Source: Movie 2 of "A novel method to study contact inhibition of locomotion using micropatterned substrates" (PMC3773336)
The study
The authors dissociate cranial neural crest cells from stage 18 Xenopus laevis embryos and culture them on straight fibronectin lines, 22 µm wide and 44 µm apart, printed on plastic dishes. The lines confine migration to one dimension, so that encounters between cells can be standardised and scored.

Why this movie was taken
It gives example encounters between cells on lines, for a scheme that classifies cell–cell collisions. Three separate examples are stacked top, middle and bottom, each with the authors' category label printed on it; the cells run along the horizontal axis. Embryos were injected with mRNA for membrane-GFP (green, cell membrane) and nuclear-RFP (red, nucleus; yellow where it overlaps strong green). The treatment of the cells in each panel is not stated: the paper uses control cells, cells expressing DshDEP+ (blocks Wnt/PCP signalling) and cells given the ROCK inhibitor Y-27632. Frame interval, duration and scale are not given for this movie.

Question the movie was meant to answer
When two cells confined to a line meet, what does each cell do during and after contact, and how do the positions of their nuclei change?

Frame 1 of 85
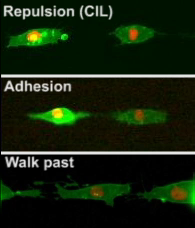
Cranial neural crest cells crawl by extending actin-rich protrusions at one end, gripping fibronectin through integrins and pulling the rear forward with actomyosin. In open culture, two colliding crest cells normally show contact inhibition of locomotion: cadherin contact and Wnt/PCP signalling are known to raise RhoA/ROCK activity and suppress Rac locally, so protrusions collapse and each cell repolarises away. The fibronectin line leaves a cell few choices: reverse, stay attached or squeeze past. Nuclear order and spacing, reported by nuclear-RFP, should tell these apart.

At the start, the repulsion and adhesion pairs are still apart, with bare line between their membrane-GFP outlines, so contact signalling has probably not begun. In the repulsion pair, one cell carries a rounded membrane bleb or vesicle at the end facing its partner, while the partner trails a long thin process from its far side, probably a retraction fibre. In the adhesion pair, the more strongly labelled cell is spindle-shaped with a narrow process at each end, so its polarity is unclear; its partner is flatter. The walk-past cells are more crowded: thin processes and membrane strands nearly bridge the gaps between three cells, so fine contacts may already exist. Direction of travel cannot be read from one frame.

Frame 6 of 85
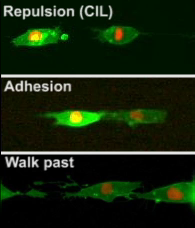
The adhesion pair has now met, mainly because one cell did the travelling: the strongly labelled cell's nucleus advanced well over one nuclear diameter while its partner's barely shifted. Its leading process now meets or overlaps the partner's near end, so cadherin contacts could be forming, though neither cell has visibly retracted.

The repulsion pair is still separated, and the approach is also lopsided. The partner crawls inward with fine protrusions ahead and its thin fibre behind, supporting the retraction-fibre reading. The other cell's nucleus hardly moves, and its rounded membrane body stays in place, so that may be a shed vesicle stuck to the substrate.

In the walk-past group, the middle and neighbouring cells converge, their nuclei drawing closer. The middle cell thins at its rear and extends its front alongside the neighbour's tapered process, the first hint of sideways overlap. The strands behind it stay put, probably membrane left on the line rather than active processes.

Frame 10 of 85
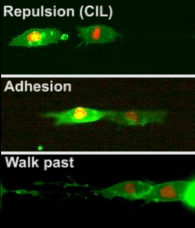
The walk-past pair has gone from touching tips to a broad contact. The middle cell drove most of this: its nucleus advanced about two nuclear diameters and its rear let go, leaving membrane fragments on the line, while its neighbour edged inward. A bright curved membrane-GFP band now marks their interface, probably apposed or overlapping membranes; it does not by itself show a mature junction. Fine processes persist beside the contact and nuclear order is unchanged, so passing has not happened. A very bright cell close behind the neighbour may limit its room to back away.

The adhesion pair stays joined, and its nuclei have drawn slightly closer from both sides. Neither cell pulls back, though the partner reshapes its membrane along one edge.

In the repulsion pair, the partner keeps crawling inward, but a gap remains. The other cell's nucleus stays nearly still as its far end extends slightly away, too little to call repolarisation before contact. The rounded body again stays fixed, favouring a shed vesicle.

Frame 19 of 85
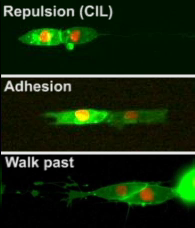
The repulsion pair has collided, and its nuclei are now about half as far apart as before. The partner's leading fringe of fine protrusions smoothed before the gap visibly closed; then the other cell moved in too. A flat membrane-GFP band now separates them, probably apposed membranes where cadherin contacts could start Wnt/PCP–RhoA signalling. The partner still trails its fibre, so neither cell has reversed. The rounded body slid to their flank, so it was not firmly stuck to the substrate, as I had suggested.

In the walk-past pair, the neighbour now does most of the moving, tapering behind toward the very bright cell, while the middle cell's nucleus slips back slightly. Their interface has turned into a long diagonal, setting the cells partly side by side without changing nuclear order. The middle cell also spreads a branched process behind itself, perhaps a trial protrusion away from contact.

The adhesion pair stays joined with little nuclear movement. The stronger cell's front has broadened against its partner, extending their contact rather than retracting.

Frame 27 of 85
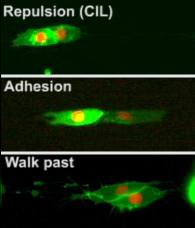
The walk-past cells are now sliding alongside each other. The neighbour's nucleus has advanced while the middle cell's barely moved, roughly halving their spacing along the line, though their order is unchanged. Their membrane-GFP interface has lengthened along the line as each cell spreads along the other's flank, so contact has not stopped forward movement. The neighbour has also separated from the very bright cell, leaving thin strands, so it now advances with free space behind it. The middle cell's branched process has shrunk, which weakens my idea of a trial protrusion away from contact.

The repulsion partner still pushes inward, crowding the nuclei until the flat interface is obscured, probably by overlap. The other cell spreads a spiky front at its free end, perhaps early repolarisation, but neither has separated. The rounded body has drifted off, supporting a loose vesicle.

The adhesion pair shifts slightly together, the partner following without breaking contact. The partner's brief sideways process has withdrawn, probably finding little adhesive support off the fibronectin.

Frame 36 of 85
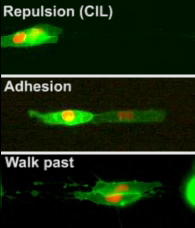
The walk-past pair has now truly passed: the neighbour's nucleus drew level with the middle cell's, then moved beyond it, reversing their order along the line. The neighbour did the work, pushing a broad front along its flank and pulling in its rear, while the middle cell's nucleus barely moved. Their interface straightens but persists, so any cell–cell adhesion is probably weak or remodelled fast enough to allow sliding.

In the adhesion pair, the stronger cell begins to back off. Its contact end draws back first, then its nucleus shifts away as it extends a process from its free end. The partner's nucleus hardly moves, yet its thin near end stretches and stays attached, as if junctions resist a CIL-like retreat.

The repulsion pair travels together toward the first cell's free end. That cell may have repolarised, but the partner follows. A blunt process appears at the pair's trailing end, perhaps starting reversal, though overlap hides which cell owns it.

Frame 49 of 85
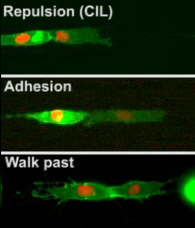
The repulsion partner has reversed, the key step of contact inhibition of locomotion. Its nucleus turns back about two nuclear diameters along the line it came by, and it spreads a broad, fringed front on the side away from contact. The blunt process seen earlier at the pair's trailing end was probably not the start of this front: its membrane-GFP matched the first cell's stronger label, so it was probably that cell's contact-side edge lapping over or under the partner, and it draws back as the partner's front spreads. Local RhoA/ROCK activity at contact, with Rac-driven protrusion at the free end, would produce this, though neither is imaged. The first cell's nucleus now barely moves, having already travelled toward its own free end. Nuclear order is kept, and the contact has narrowed to a tapered neck.

The walk-past cells also draw apart, but in swapped order and in their original directions. The neighbour again moves more, spreading a spiky front over the deposited membrane. Their long flank contact shrinks to a bright, narrow junction between their rears.

In the adhesion pair, the stronger cell backs away slowly and lately extends a long, thin process from its free end. The partner's near end broadens and follows, preserving contact while its nucleus stays put.

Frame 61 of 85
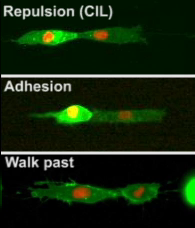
The repulsion partner keeps crawling away behind its broad front, but the first cell does not keep moving toward its own free end. Its nucleus first stays put, then moves after the partner while its far end pulls in and tapers. Nuclear spacing therefore widens mostly early, then only slowly. The neck between them has thinned to a narrow bridge that probably carries tension, so the first cell may be dragged, although active following is possible. Repolarisation has occurred without full separation.

The adhesion pair's retreat has failed. The stronger cell shortens and rounds up against its partner, its nucleus moving inward fastest late in the interval while the partner's barely shifts. Actomyosin contraction against a persistent junction could do this. The process at its free end now trails, so it has not become a lasting front.

The walk-past cells separate slowly in their swapped order, their contact thinning to a strand. The middle cell compacts and its front pulls back, leaving fine fibres toward the very bright cell.

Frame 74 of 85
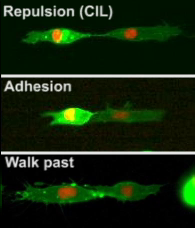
The repulsion pair is now nearly apart. The partner crawls on behind its broad front, and its nucleus pulls well ahead mid-interval while the first cell's nucleus stalls. Their bridge is drawn into a fine tether, perhaps a retraction fibre still holding a junction. The first cell's nucleus then moves after the partner while its far end holds on and spreads into a ragged lobe. That favours dragging over active following, and the lobe may be the start of its own repolarisation.

The walk-past separation has now stalled: the neighbour advances, but the middle cell's nucleus moves after it almost as far, so spacing barely changes. The middle cell's front re-extends as a taper yet does not carry its nucleus forward. The contact brightens and thickens slightly from the earlier strand, and its membrane-GFP spots could be folded membrane or persisting adhesion that couples the two cells.

In the adhesion pair, both nuclei shift slightly toward the stronger cell's free end, where it adds a second process. The contact narrows but holds, while the partner's far end stays put and it sends out short sideways protrusions.

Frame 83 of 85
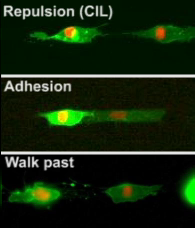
The walk-past neighbour finally lets go. Little changes at first, then its contact breaks: its nucleus jumps well over one diameter onward and its rear snaps in, leaving membrane spots on the line. It becomes shorter, brighter and blurred, probably rounding up and thickening out of focus. The middle cell's nucleus hardly moves, so the bright contact spots probably marked adhesion under tension, which delayed separation after passing.

In the repulsion pair, the first cell's nucleus initially closes on its partner, then slips back slightly as the partner surges away. The tether becomes faint and seemingly discontinuous, fitting release of tension. I misread the first cell's far lobe as possible repolarisation: it is now a narrow-necked, retracting tail, while short processes extend toward the partner, so active following remains possible.

In the adhesion pair, the stronger cell's nucleus shifts away early, then nearly stops. Its contact end thins into a process that still reaches the partner, whose sideways protrusions withdraw, so this retreat still fails to separate them.

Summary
Cranial neural crest cells pull themselves along fibronectin by protruding at one end and retracting the other, so a collision's outcome depends on whether contact reverses polarity, holds the cells, or lets them slide. With no frame interval given, times are frame numbers. The 85 frames hold only 20 distinct images, each held for up to five frames, so events are dated only to within about five frames and sudden jumps may reflect coarse sampling.

- Repulsion: The partner did most of the approaching and made contact by frame 19. The first cell then moved about two nuclear diameters toward its own free end (frames 23–40) while the partner followed. The partner turned back between frames 36 and 40 and crawled away behind a new front. A tether thinned until frame 83, and the first cell moved after its partner (frames 53–79).
- Adhesion: The cells met by frame 6. The stronger cell backed off twice (frames 23–49 and 74–83) and came back in between, but contact never visibly broke.
- Walk past: Broad contact at frame 10 became flank-to-flank sliding by frame 27. The nuclei were level at frame 31 and swapped by 36, and the last attachment broke between frames 79 and 83.

In other work, contact-activated Wnt/PCP raises RhoA/ROCK activity and Rac falls at the contact (PMC4761371), and tension across the contact helps cells separate (PMC5988567); none of these is measured here.

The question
The movie answers this clearly for what these three pairs did, but only partly in general: each outcome has one example, and treatment and timing are unknown.

- Repulsion: Nuclear spacing collapses (frames 1–36), then widens with order kept (from frame 40), apart from a brief narrowing at frame 79. Both cells change direction: the first cell moves away after contact but later follows its partner; only the partner keeps going away.
- Adhesion: Spacing falls by about a third by frame 10 and to half its starting value at frame 23. It recovers to about four-fifths at frame 49, falls again, and ends near two-thirds. One cell retreats without escaping.
- Walk past: Nuclei converge, draw level and swap order by frame 36, then separate (frames 40–57), stall, and part fully at frame 83. The larger nucleus stays with the neighbour, supporting the swap.

The molecular cause of each choice is not shown.

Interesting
1. Nuclear shape follows the encounter. The repulsion partner's nucleus is elongated across the line at frames 1 and 10, along it at frame 61 while bridged, and across it again at frame 83. Tension transmitted to the nucleus could explain this; rotation of a flattened nucleus could too. The change is fairly clear, its cause a guess. Test: 3D imaging, cutting the bridge by laser, and disrupting nucleus–cytoskeleton (LINC) links.

2. The adhesion partner's nucleus drifts toward contact while its far end stays put. Junctional pulling or internal nuclear repositioning could do this. I am confident of the drift, not its cause. Test: traction-force microscopy, with cadherin or myosin perturbed.

3. The walk-past neighbour's front spreads over membrane left by the other cell. The remnants might guide or support protrusion, but both cells share one fibronectin line, so I am unsure. Test: compare protrusion on clean lines and on lines carrying remnants, or ablate the remnants.

